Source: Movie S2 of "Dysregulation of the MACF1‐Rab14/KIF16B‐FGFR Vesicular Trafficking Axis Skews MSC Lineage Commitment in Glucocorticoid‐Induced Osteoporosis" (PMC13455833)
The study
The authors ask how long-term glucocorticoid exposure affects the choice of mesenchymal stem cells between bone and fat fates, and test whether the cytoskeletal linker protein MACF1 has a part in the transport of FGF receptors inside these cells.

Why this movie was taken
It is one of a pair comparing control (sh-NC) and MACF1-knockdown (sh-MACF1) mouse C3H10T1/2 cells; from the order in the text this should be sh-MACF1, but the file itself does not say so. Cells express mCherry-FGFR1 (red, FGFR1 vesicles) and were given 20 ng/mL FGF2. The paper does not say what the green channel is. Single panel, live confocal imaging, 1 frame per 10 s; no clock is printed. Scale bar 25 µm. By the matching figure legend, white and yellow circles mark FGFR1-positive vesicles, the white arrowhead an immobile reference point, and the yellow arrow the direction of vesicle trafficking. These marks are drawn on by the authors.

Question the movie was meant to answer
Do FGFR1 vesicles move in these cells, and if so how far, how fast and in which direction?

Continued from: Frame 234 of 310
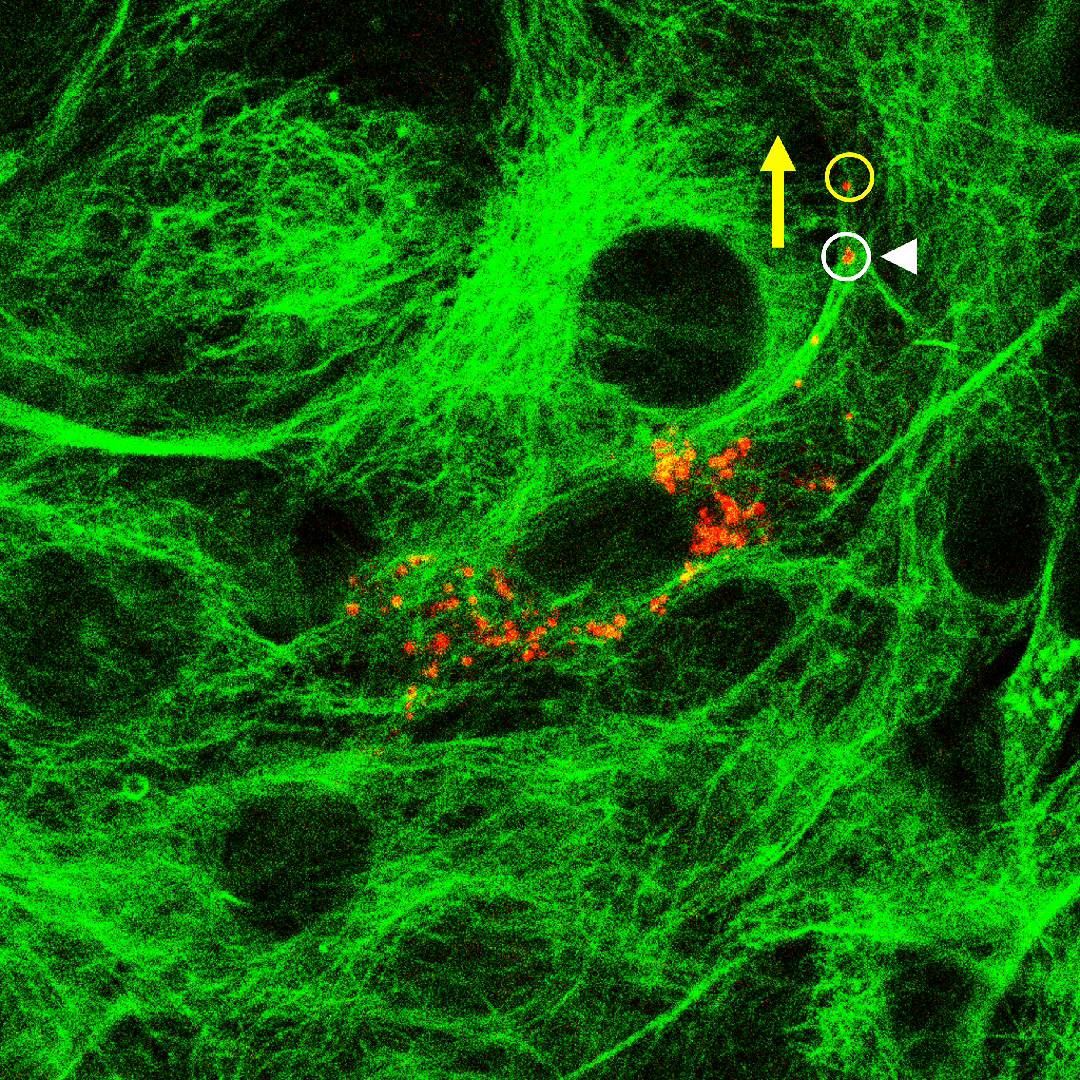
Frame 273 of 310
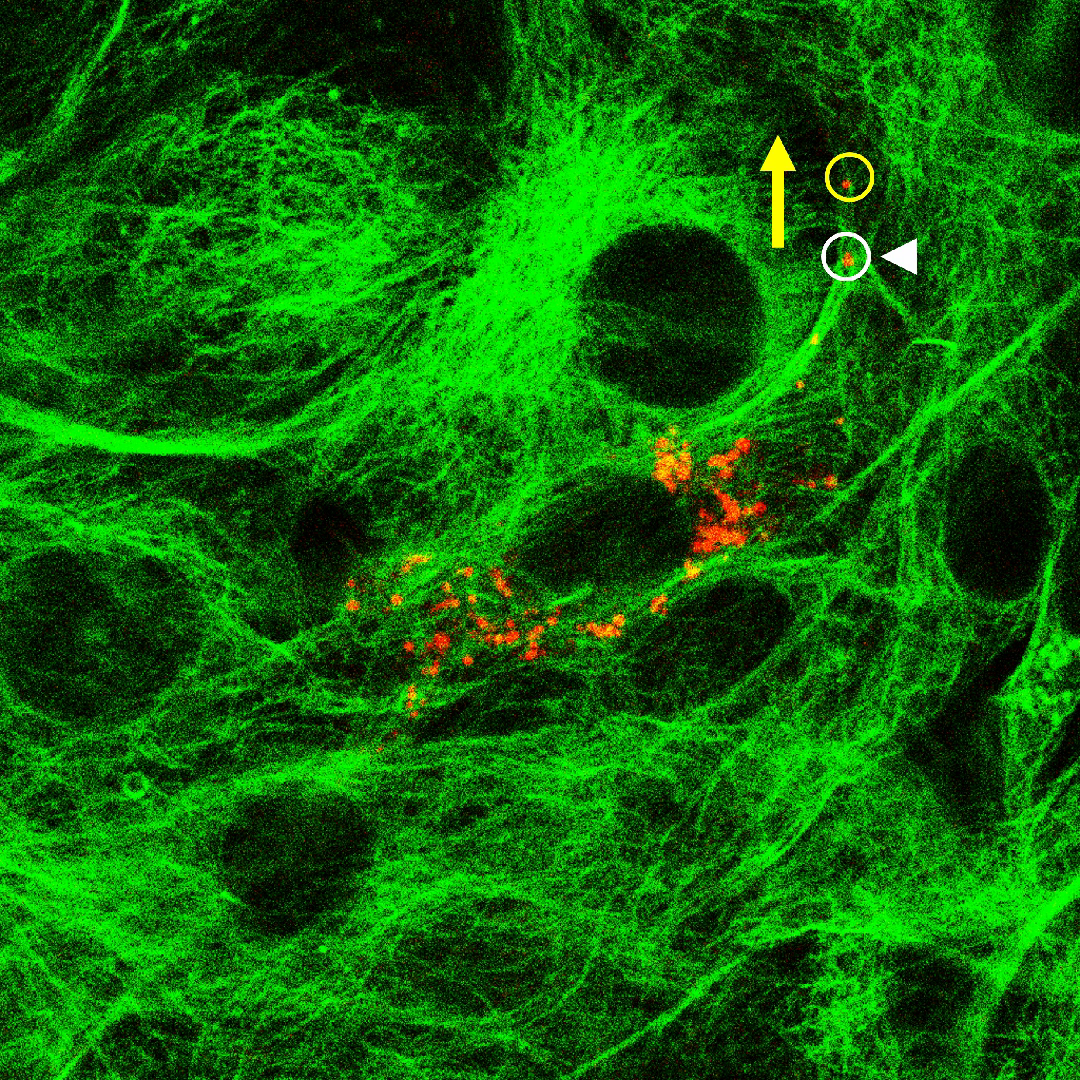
FGFR1 vesicles are mostly paused again, with one exception. The vesicle beyond the larger perinuclear cluster moved about 0.3 µm, then 0.8 µm, the second step angled back toward the packed pool. Its image was held in between, so the apparent long standstill is not a pause of the vesicle. Unequal steps fit a motor that re-engages now and then, and its net course since the reversal is inward, so dynein is a reasonable guess. Its track remains unresolved.

The two vesicles on the curved bundle wobble by a few tenths of a micrometre without net progress, so their shuttling has lapsed. The tracked vesicle lies perhaps 0.5 µm farther from the reference, but most of that comes from the reference spot, which looks like two touching vesicles, settling back toward the bundle. The "immobile" marker therefore wobbles by about as much as the apparent gain, which is not evidence of outward transport.

The short filament beside the elongated nucleus stays in place, as do the thick bundles, and both packed pools rearrange only locally.

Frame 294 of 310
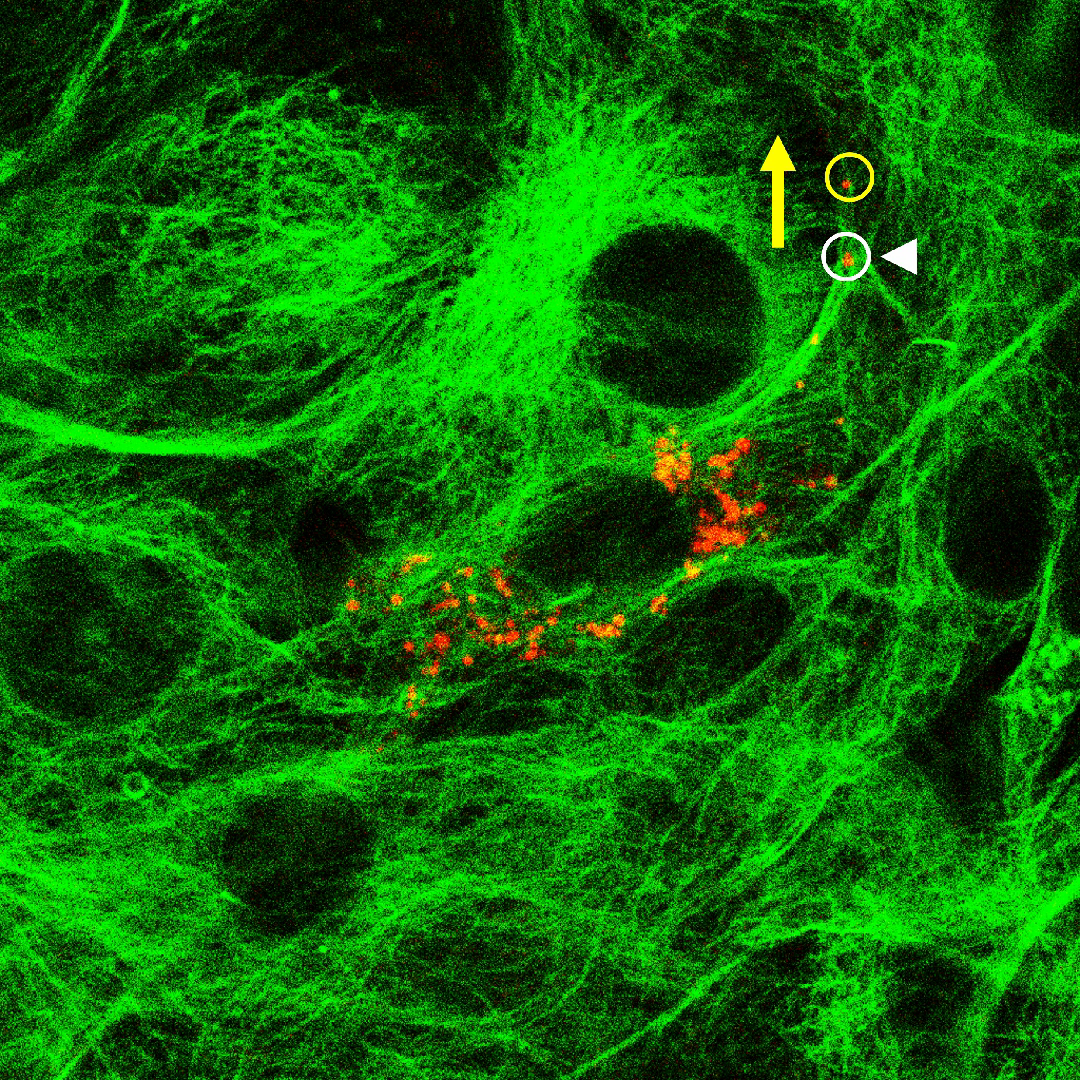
No FGFR1 vesicle or filament changes position over this interval, and this should not be read as another pause. Even the background grain looks the same, whereas separate live exposures would differ in noise, so the movie is holding its last image, as it did at the start. The stillness therefore says nothing about motors, tethering or MACF1.

The cell's behaviour is best judged from the earlier frames. A few peripheral vesicles moved about half to one and a half micrometres between exposures, with pauses and reversals, and one made a run of about 3 µm in a single step, while both perinuclear pools stayed largely in place. That fits cargo that engages motors only briefly, or is loosely tethered to a flexing network. The tracked vesicle ends without a convincing outward gain on the reference, so the arrow's direction remains unsupported here. Poor net transport of that vesicle would be compatible with MACF1 loss, but this movie's identity is unconfirmed and only the matched control could test that link.

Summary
C3H10T1/2 cells hold FGFR1 in crowded pools at both poles of one nucleus, within a filament network that is probably microtubules: what looks like the same marker shows a spindle-like array in a dividing cell in another movie of the paper. In other cells most FGFR1 sits in a stored pool of post-Golgi vesicles (PMC10741464), so a standing pool need not mean blocked transport. A few outlying vesicles move, with pauses and reversals. Each exposure is repeated for 13 frames, so the moving part (39 to 273) covers only about 3 minutes at 10 s per exposure.

The vesicle leaving the larger cluster ran about 3.4 µm in one step (52 to 65), was about 8.4 µm from its start by frame 156, then came back about 3.6 µm by frame 273. The curved-bundle vesicle nearest the reference ended about 2.8 µm inward of its frame-39 position, and the outermost vesicle at the other pole about 1.8 µm nearer the nucleus. Brief motor engagement, opposing motors or tethering to flexing filaments all fit.

The opening still matches the last image best, about as well as two successive exposures match, so it was probably taken just after it. Similarity cannot show which way time runs; if the series were stored backwards, every direction here would reverse. The vesicles dim slightly and unevenly in playing order, which weakly favours the order shown.

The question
Yes for some vesicles, hardly for the marked one. The clearest mover covered 0.3 to 3.4 µm per 10 s step: about 340 nm/s in its fastest step, about 140 nm/s at 130–156, and about 100 nm/s net over 52–156. These are averages over 10 s, so true runs could be faster. Its main course was outward from the pool, then back; the bundle vesicle and the other pole's outlier went net inward. The authors' tracked vesicle does not follow the arrow in playing order: its distance from the reference is about 7.3 µm at frame 39, 7.9 at 91, 6.3 at 221 and 7.2 at 273, partly because the reference wobbles. The unconfirmed sh-MACF1 identity and the single cell limit any MACF1 claim. In the partner file the circled vesicle appears to close a gap of about 6 µm, but its circles do not always sit on a clear vesicle, so the contrast is only suggestive.

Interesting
1. Neighbouring vesicles on the curved bundle drew together, one moving about 2.8 µm inward and the other about 1 µm outward (39 to 273), shrinking their gap from about 8 to 4.5 µm. This could mean mixed filament polarity or vesicle-specific motors. Moderate confidence, since bundle flexing could contribute. Test: image faster with EB3 comets to map polarity, then inhibit dynein or deplete kinesin-1.

2. FGFR1 vesicles occupy both poles of the nucleus and keep that layout despite local rearrangement. The pools may be anchored, or be different compartments. I am confident of the persistence, not the cause. Test: co-label Golgi, Rab5, Rab11 and LAMP1, plus Rab6a and Rab8a for the post-Golgi store, pulse-label surface receptor, and depolymerise microtubules or actin.

3. A ring about 2–3 µm across in the filament channel persists in a neighbouring cell, though less complete at frame 208. It might be a filament-caged vacuole or a curled filament. I am confident it exists, unsure of its identity. Test: z-stacks with tubulin, actin and membrane markers, or correlative electron microscopy.

